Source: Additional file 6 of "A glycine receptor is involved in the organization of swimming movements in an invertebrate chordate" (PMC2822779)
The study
The authors study how the tadpole-like larva of the ascidian Ciona intestinalis controls its tail movements. They use drugs, antibody staining, gene expression, receptor expression in frog oocytes and gene knockdown to examine glycine signalling in this simple nervous system.

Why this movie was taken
It compares larvae from fertilized eggs injected with one of two morpholinos: an antisense (+) oligo against the glycine receptor gene Ci-GlyR, or a control (-) oligo with five mismatched bases. A title card is followed by high-speed clips shown one after another: first (+) morpholino, with two larvae (probably one per clip), then a third clip with (-) morpholino. The image is plain greyscale, with no fluorescent marker. The last frame has a recorder overlay with a clock, 400 FPS and 1/2000 sec (probably the shutter), so playback is probably slowed. The clock may differ between clips. No scale bar is given, and the caption does not say whether the larvae are free or tethered.

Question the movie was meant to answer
Does reducing Ci-GlyR expression affect how the larva moves its tail and swims, compared with the mismatched control?

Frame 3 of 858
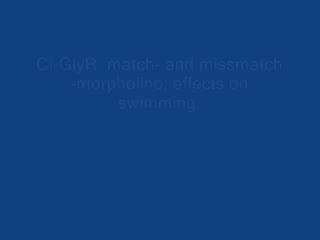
The system is the swimming circuit of the *Ciona* tadpole larva, one of the smallest chordate motor systems. In work on this species, the tail has a stiff notochord flanked by two bands of muscle, 18 cells per side, with a dorsal nerve cord above. Five pairs of cholinergic motor neurons in the motor ganglion, at the trunk-tail junction, excite the muscle. Gap junctions couple the muscle cells on each side, so excitation of the innervated front cells spreads down the band toward the tip as a wave (PMC5140270). Swimming requires left and right bands to contract in turn, bending the tail against the notochord.

Alternation is thought to depend on glycinergic neurons in the anterior tail cord whose axons cross the midline (PMC6499539). Glycine opens GlyR, a chloride channel, and probably silences motor neurons on one side while the other fires. The antisense morpholino should reduce Ci-GlyR protein; the five-base mismatch should not, so it controls for injection and oligo toxicity. If crossed inhibition sets the alternation, knockdown larvae should bend one-sidedly or co-contract rather than beat rhythmically. Weak or malformed tails would instead suggest a developmental defect.

No larva is visible yet: the fading-in title names only the match and mismatch comparison, so the circuit's state is still unknown.

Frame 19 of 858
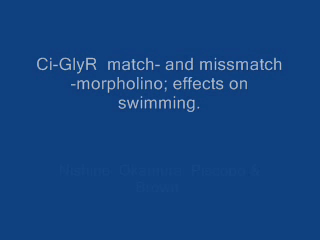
The larva's swimming circuit is still unobserved: only the title card has become fully legible, with the authors' names starting to appear, so nothing yet bears on how Ci-GlyR knockdown changes tail movement. The title confirms that swimming itself is the readout, which means the receptor's role must be inferred from muscle output rather than from recorded neurons.

That inference has a limit worth holding in mind. A morpholino injected into the egg acts throughout development, so an altered beat could come from missing glycine transmission in the larva or from a circuit that was built differently without it. The mismatched oligo controls for injection and general toxicity, but it cannot separate those two possibilities; acute block of the receptor with a drug such as strychnine would do that better.

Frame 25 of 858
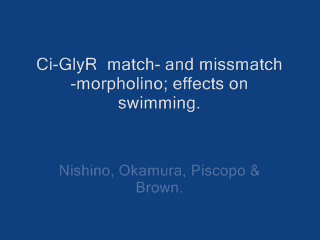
The larva has still not appeared: only the title card is on view, with the authors' names now readable, so the swimming circuit has shown nothing new and no earlier expectation is strengthened or weakened.

When the larvae do appear, the most informative sign will be whether the tail crosses its midline on successive bends. Crossing would mean that the left and right muscle bands still take turns, and so that some alternation survives the loss of receptor. A morpholino usually lowers a protein rather than abolishing it, so leftover Ci-GlyR could probably support a partial rhythm, and knockdown larvae may differ from one another in how much they retain.

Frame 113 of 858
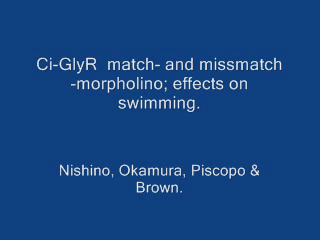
The larva's swimming circuit remains unobserved: the title card stays up throughout this interval, so there is still no evidence about how the tail moves with or without normal Ci-GlyR.

One consideration for the clips ahead is speed. In other work, late-stage *Ciona* contract their tail muscle about ten times per second (PMC9880257), so each muscle band has only some hundredths of a second to contract and relax before the opposite side takes over. Crossed inhibition would have to act within that time, and a fast ligand-gated chloride channel such as GlyR is suited to it. Swimming this fast must be filmed at hundreds of frames per second, so that each half-beat is resolved well enough to tell true left-right alternation from repeated bending to one side.

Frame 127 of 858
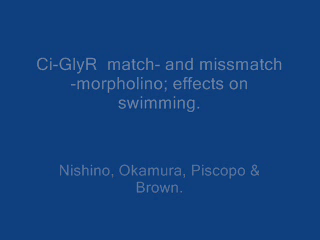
The larva's swimming circuit still cannot be seen: the title card is only fading out, so this interval neither supports nor weakens any expectation about Ci-GlyR knockdown.

The clips with the antisense morpholino should come first, before the mismatched control, so the first larva will have to be read without a normal beat from this movie to compare it with. The first things to check are therefore whether the tail is straight and well formed at rest, and whether it can bend strongly at all. A well-shaped tail that contracts with force would suggest that the notochord, muscle and cholinergic drive are largely intact, and would point to a fault in how left and right activity is coordinated. A short, kinked or feebly moving tail would leave a developmental or muscle defect as an equally good explanation.

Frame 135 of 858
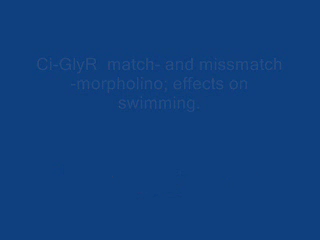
The larva's swimming circuit is still out of view: the title has nearly faded and no animal has replaced it, so the effect of Ci-GlyR knockdown remains untested here.

One further distinction will matter once a larva appears. Losing crossed inhibition need not silence the tail, because the cholinergic motor neurons that excite the muscle do not themselves depend on glycine. If both bands then contract together, their forces would oppose each other across the notochord and the tail would probably stiffen or quiver with little net bend. If one band is driven earlier or harder, the tail would instead flex toward that side and recoil through the elasticity of the notochord and tunic. A passive recoil should stop near the midline, whereas a bend well past it, to the other side, would need active contraction of the opposite band.

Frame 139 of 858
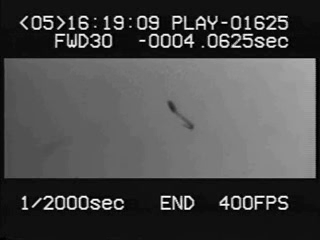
The first larva, which by the clip order should carry the antisense (+) morpholino, has built a recognisable body plan: a compact trunk and a slender tail, with no gross shortening. This makes a severe failure of tail elongation unlikely, though fine defects in notochord or muscle could not be seen at this size.

The tail is nearly straight for most of its length but folds back sharply near its tip, like a hook. If muscle is holding that bend, the band on its inner side is shortened more than the opposite band. A single posture cannot separate a sustained one-sided contraction from a bend travelling toward the tip during a swimming beat, or from a permanent kink. Unfolding would argue against a kink, and crossing to the other side would show that alternation survives.

The recorder confirms 400 frames per second for this clip, or 2.5 ms per recorded frame, fast enough to follow individual bends.

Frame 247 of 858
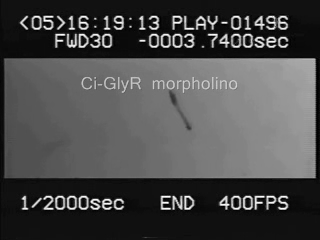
The knockdown larva's muscle and excitatory drive still work: over about 0.32 s on the recorder clock the tail flexes at the trunk-tail junction five times, always toward the same side, and straightens between most flexions. Peaks come every 60-84 ms. The first three are deep Cs, the second held for about 40 ms, and the last two are milder. The distal hook opens in every flexion, so it was not a fixed kink, and the label confirms this larva received the Ci-GlyR morpholino.

The tail base returns to the midline but never bends appreciably beyond it, as expected if one band dominates once crossed inhibition is weakened. Each time the tail has straightened, however, its outer part hooks toward the opposite side, and the hook runs out at the tip as the next flexion begins. That could be a weak contraction of the other band reaching the tip, or a flexible tip lagging in the water, so some alternation may survive. The outline shortens in the hooked phases, so part of this fold lies out of the view plane and its true side and depth are uncertain.

The trunk shifts by less than a quarter of body length. No holder is visible, so the larva is probably free and these bends yield little thrust.

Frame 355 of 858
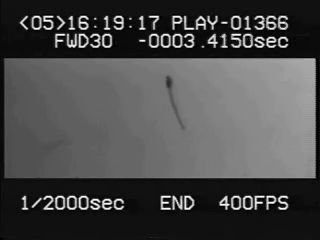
The knockdown larva keeps flexing and relaxing toward one side. Over about 0.33 s its tail flexes at least four times, always hollow on the same side, and the tail base recoils to the midline without passing it. The flexions are now less regular, 54 to 108 ms apart, with a pause of about 60 ms in which the tail stays only slightly curved. Excitatory drive clearly persists, while a contraction of the opposite band strong enough to bend the base does not appear. The opposite hook at the tip shrinks and is no longer recognisable in the last flexions. All this fits one muscle band dominating when crossed inhibition is reduced.

Two cautions apply. In the last two flexions the trunk rounds up, the outer tail curls toward the hollow side and the whole outline shrinks by a quarter to a half, so these bends are strong but lie partly out of the view plane. The larva has probably pitched or rolled, and bends to the other side could be hidden. In other work, unmanipulated larvae in low-activity states also flick the tail to one side (PMC9352054), so one-sided flicks alone do not prove loss of inhibition.

The trunk gains only about a third of a body length, so the flexions yield little net thrust.

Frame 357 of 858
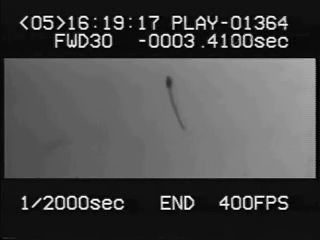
The knockdown larva holds its shallow one-sided bend almost unchanged over 5 ms on the recorder clock. The trunk stays put and the tail keeps its curve, with the tip moving by no more than about a tail's width, too little to count as a new bend or a recoil.

In this larva's own faster strokes the trunk swings by some 30 to 40° within about 6 ms. This tail is therefore either at the turning point of a flexion, where movement is slowest, or in a slower phase in which the muscle on the hollow side probably keeps some tension or is only beginning to relax. The opposite band shows no sign of pulling the tail across the midline at this moment. So short a stretch cannot tell a brief turnaround from a sustained contraction, nor does it settle whether some alternation survives.

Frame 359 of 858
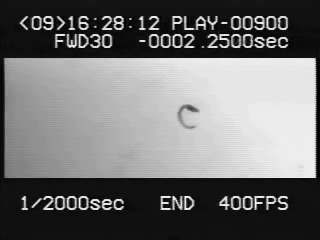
The cut brings in a different recording, so the change from a shallow curve to a tight C is not a movement by the first animal. By the clip order this should be the second Ci-GlyR knockdown larva, though no label is on view yet. The hours and minutes on the overlay run at playback speed, so they do not tell how long after the first clip this one was recorded.

This larva's tail curls smoothly in one direction from its base almost to its tip, bringing the tip back near the front of the trunk. If muscle is producing the bend, the band on the hollow side has shortened along most of its length while the opposite band yields. That fits gap-junction-coupled cells acting together, and suggests strong excitation of one side. The tail has no obvious gross shortening, if the magnification is the same.

One posture cannot distinguish a brief flick, which normal *Ciona* larvae also make, from a sustained contraction or a permanently curled tail. Straightening would exclude the last, and a bend past the midline would show the opposite band working.

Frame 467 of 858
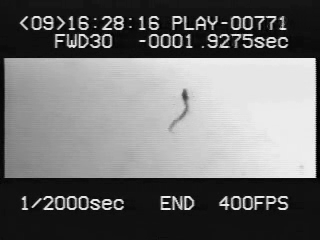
This larva runs a lopsided rhythm, and its opposite muscle band is probably working. Over about 0.32 s its tail closes into three deep Cs toward the same side, and each C gives way to a bend in the opposite direction, the third just forming. That excludes a permanently curled tail. A cycle takes about 0.12 to 0.13 s, of which the C fills more than half and the reversal only about 30 ms.

The Cs turn the tail through roughly 200°, about half of it at the tail base. The reversals bend mid-tail by about 70 to 80°, while the base passes the midline by at most about 35°. Each reversal starts near the base and reaches the outer tail about 20 ms later. Passive recoil should stop near the midline, so the opposite band has probably contracted, more briefly and weakly than its partner, although some whip of a flexible tail may add to the curve.

If this is the second knockdown larva, leftover receptor might support such unbalanced alternation. The trunk swings through more than a right angle in each cycle with little net travel. No holder is visible, so the larva is probably free and the bends make poor thrust.

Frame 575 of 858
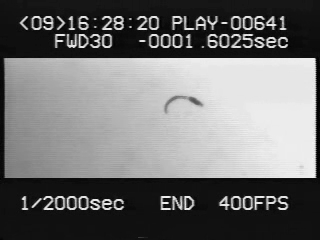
This larva keeps driving one muscle band hard, and the other more weakly each time. Over 0.325 s on the recorder clock, three deep Cs close toward the same side, each preceded by a reversed bend. The mid-tail reversal lessens from nearly 70° to about 65° and then a little over 40°, and after the third C the tail uncurls only halfway, without crossing the midline. Contraction of the opposite band therefore seems to be fading, or is being overtaken as the dominant side fires again sooner, because the cycle also shortens slightly to about 0.11 s. Drag on a flexible tail or elastic overshoot may contribute to the reversals.

The strokes do not cancel: the trunk swings back and forth, but its heading in successive Cs rotates by about 50° toward the hollow side. Lopsided force would probably turn the larva this way, and the body as a whole shifts by only about a fifth of its length. If this is the second Ci-GlyR knockdown, as clip order suggests, residual inhibition might preserve a biased and unreliable rhythm.

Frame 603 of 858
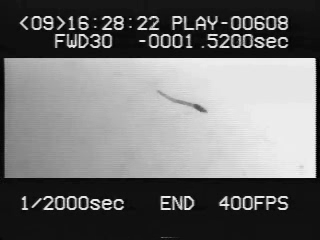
The larva's dominant muscle band contracts again before any reversal has occurred, so this beat lacks a clear counter-stroke. Over 82.5 ms the half-open C tightens by 30 to 40 ms to about the depth of the earlier ones. The base then straightens while the bend survives as a hook farther back, and the hook is nearly gone by 65 ms. The deep bend thus travels from trunk to tip. In other work, excitation spreads tailward along each coupled muscle band (PMC5140270), which could produce this, though a flexible tail lagging in the water would look similar.

The tail ends almost straight, with opposite curvature of only about 10°, no more than passive recoil could give, and it stays that way for the last 20 ms. The opposite band therefore contracts little or not at all here. Reduced crossed inhibition could make alternation fail on some beats without abolishing it, if this is a knockdown larva.

The two same-side contractions peak about 0.1 s apart, close to the earlier cycle, so the dominant side keeps its rhythm even without a counter-stroke. The trunk barely advances.

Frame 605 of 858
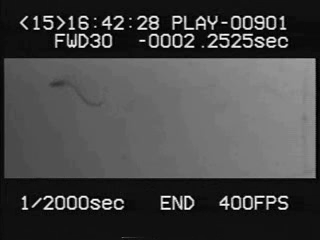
The cut brings in a third recording, so the shift from an almost straight tail to an S is not one animal's movement. By clip order this should be the mismatched-morpholino control, with Ci-GlyR presumably near normal, though no label is on view yet.

This larva's tail carries two clear opposite bends at once, one just behind the trunk and one in the outer tail. Alternating left and right contractions would produce this if each bend forms near the trunk and moves toward the tip, so that a new bend begins on one side while its predecessor is still passing along the other. Crossed glycinergic inhibition probably helps keep those contractions out of phase.

The knockdown larvae also showed opposite hooks or reversed bends, so an S alone does not prove normal swimming. The test is whether the basal bend switches sides, the bends travel tailward, and the trunk advances.

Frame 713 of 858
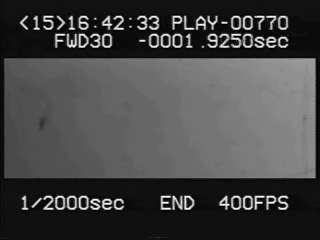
The presumed control larva passes all three tests set for it: its bends switch sides, travel toward the tip, and carry it forward. Over 0.3275 s it makes four to five full beats, each lasting 66 to 78 ms, about 14 to 15 per second. Where the whole tail can be followed, the base bends roughly 50° to one side and then about as far to the other, and each bend reaches the outer tail some 15 to 25 ms later. Passive recoil would hardly produce such matched opposite bends, so both muscle bands probably contract in turn, as expected if crossed glycinergic inhibition is intact.

The trunk wags through some 80 to 130° with each beat, yet ends a little over half a body length away, about two body lengths per second, whereas the knockdown larvae mostly stayed in place. The heading about which it wags also turns by roughly a right angle, gradually over several beats. Alternation therefore need not mean straight swimming; slightly stronger strokes on one side probably steer it.

The outer tail fades in the second half, probably leaving focus, so there the beat is read mainly from the trunk. No label yet confirms the control.

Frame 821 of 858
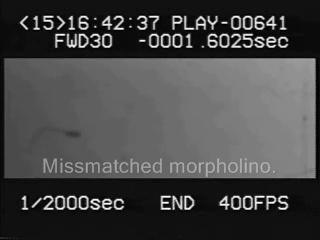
The control larva keeps using both muscle bands, then pauses and turns, and the label now confirms that it received the mismatched morpholino. Its trunk first continues to swing from side to side through about 100° every 54 to 66 ms, with opposite bends passing down the tail, as expected if glycinergic crossed inhibition keeps the two sides out of phase.

The beat then stops. For about 60 ms the tail straightens and the trunk drifts forward with little wagging, which suggests a glide. It ends with one strong contraction: the tail folds into a deep C, the trunk swings through roughly 110° in about 35 ms and slips backward by about a third of a body length, and the tail then opens and bends to the other side. In other work, normal larvae alternate beating with gliding and usually leave a glide through an asymmetric turning movement (PMC9352054), so this one-sided C probably steers and restarts swimming rather than showing a loss of alternation.

The trunk ends about half a body length away. The control is therefore not a steady swimmer, and its contrast with the knockdowns lies in the bouts of balanced alternation rather than in the absence of one-sided bends.

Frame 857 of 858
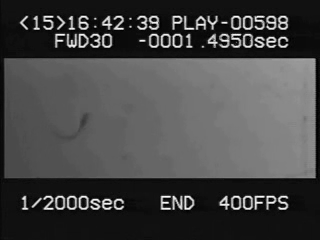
The control larva resumes alternating its two muscle bands after its turn, bending the tail to opposite sides in turn. The old bend in the outer tail gives way within 17.5 ms to an opposite bend at the base, which moves through mid-tail to a hook near the tip by 55 ms. A bend to the first side then forms, shifts outward, and is replaced by another to the second side. Such tailward waves fit each side being excited near the trunk while crossed glycinergic inhibition probably silences the other.

The cycle now lasts 84 to 90 ms, longer than the roughly 67 ms of this larva's steady beats, so its tempo varies from one moment to the next. The trunk swings by about 95 to 130° within each beat, but around a heading that stays turned by roughly 80° from the one it had before the deep C, so that contraction did steer the animal. At matching phases it advances only about an eighth of a body length.

With one control and two knockdowns, the comparison supports but cannot prove that Ci-GlyR balances the beat, and a developmental effect remains possible.

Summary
The *Ciona* larva swims when motor neurons excite the muscle bands on the two sides of its tail in turn. In other work, crossing glycinergic neurons are thought to silence one side while the other contracts (PMC6499539). After the title card (frames 3–135), the first Ci-GlyR knockdown larva (frames 139–357, about 0.65 s on its clock) made about nine flexions, all closing toward the same side. Its tail base returned to the midline without passing it, though its outer tail hooked the opposite way between many of the earlier flexions. The second larva, a knockdown by clip order (frames 359–603, about 0.73 s), repeated deep Cs of about 200° toward one side every 0.13 to 0.1 s. Five shorter reversed bends came between them, weakening from over 70° to about 40°, and the last two Cs followed each other with no reversal. Its opposite band was therefore probably weak and unreliable rather than silent. The mismatched control (frames 605–857, about 0.76 s) beat to both sides about every 67 ms, with basal bends of similar depth travelling tailward. It then glided briefly, turned with one deep C, and resumed beating at 84 to 90 ms per cycle. Excitation and contraction therefore persist in the knockdown larvae, while balance between the sides is poorer.

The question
The movie answers the question partly: larvae with reduced Ci-GlyR still move vigorously, but their strong bends are one-sided, whereas the control alternates in matched bends and travels. Frames 139–357 and 359–603 show the bias, and frames 383–393, 425–435, 465–475, 503–509 and 537–545 catch the reversals that show it is not complete. Frames 605–767 show steady alternation, during which the control covered about one body length in half a second; the second knockdown's body shifted only about a third of its length in its whole clip. No holder is visible, unlike in the tethered larvae of the study's other movie, so all three were probably free. One control and two knockdowns, seen for under a second each, cannot exclude individual or behavioural variation: normal larvae also flick the tail to one side (PMC9352054), and the control itself made a one-sided turn. The first larva also bent partly out of the view plane. No protein level, rescue or neuronal activity is shown, so acute loss of glycine transmission cannot be separated from altered development.

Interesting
1. In its most regular stretch the first knockdown flexed one side every 60 to 66 ms, close to the control's full cycle of about 67 ms, while the second knockdown took 0.1 to 0.13 s. One side may therefore be able to keep a near-normal rhythm without a strong counter-stroke, although prolonged contractions may slow it. Confidence is low to moderate with one animal each; measuring intervals in many larvae, with and without strychnine, while recording motor neurons would test it.

2. In the second larva the reversed bends weakened over successive cycles and then failed. Residual inhibition may fail to restrain the dominant side for long enough, or the larva may simply have changed behaviour. The fading is clear, its cause uncertain. Calcium imaging of both muscle bands in a restrained tail would show whether the weak side is unexcited or is excited together with its partner.

3. Each knockdown kept the same bending side. An existing left-right difference in excitation may be unmasked when mutual inhibition weakens, or uneven morpholino effects may choose the side, or both larvae may have been making the one-sided flicks seen in normal animals. Confidence in the bias is moderate, but rolling could confuse anatomical side. Scoring dorsal-up larvae for left or right, and tracing the morpholino, would show whether the bias is shared or random.

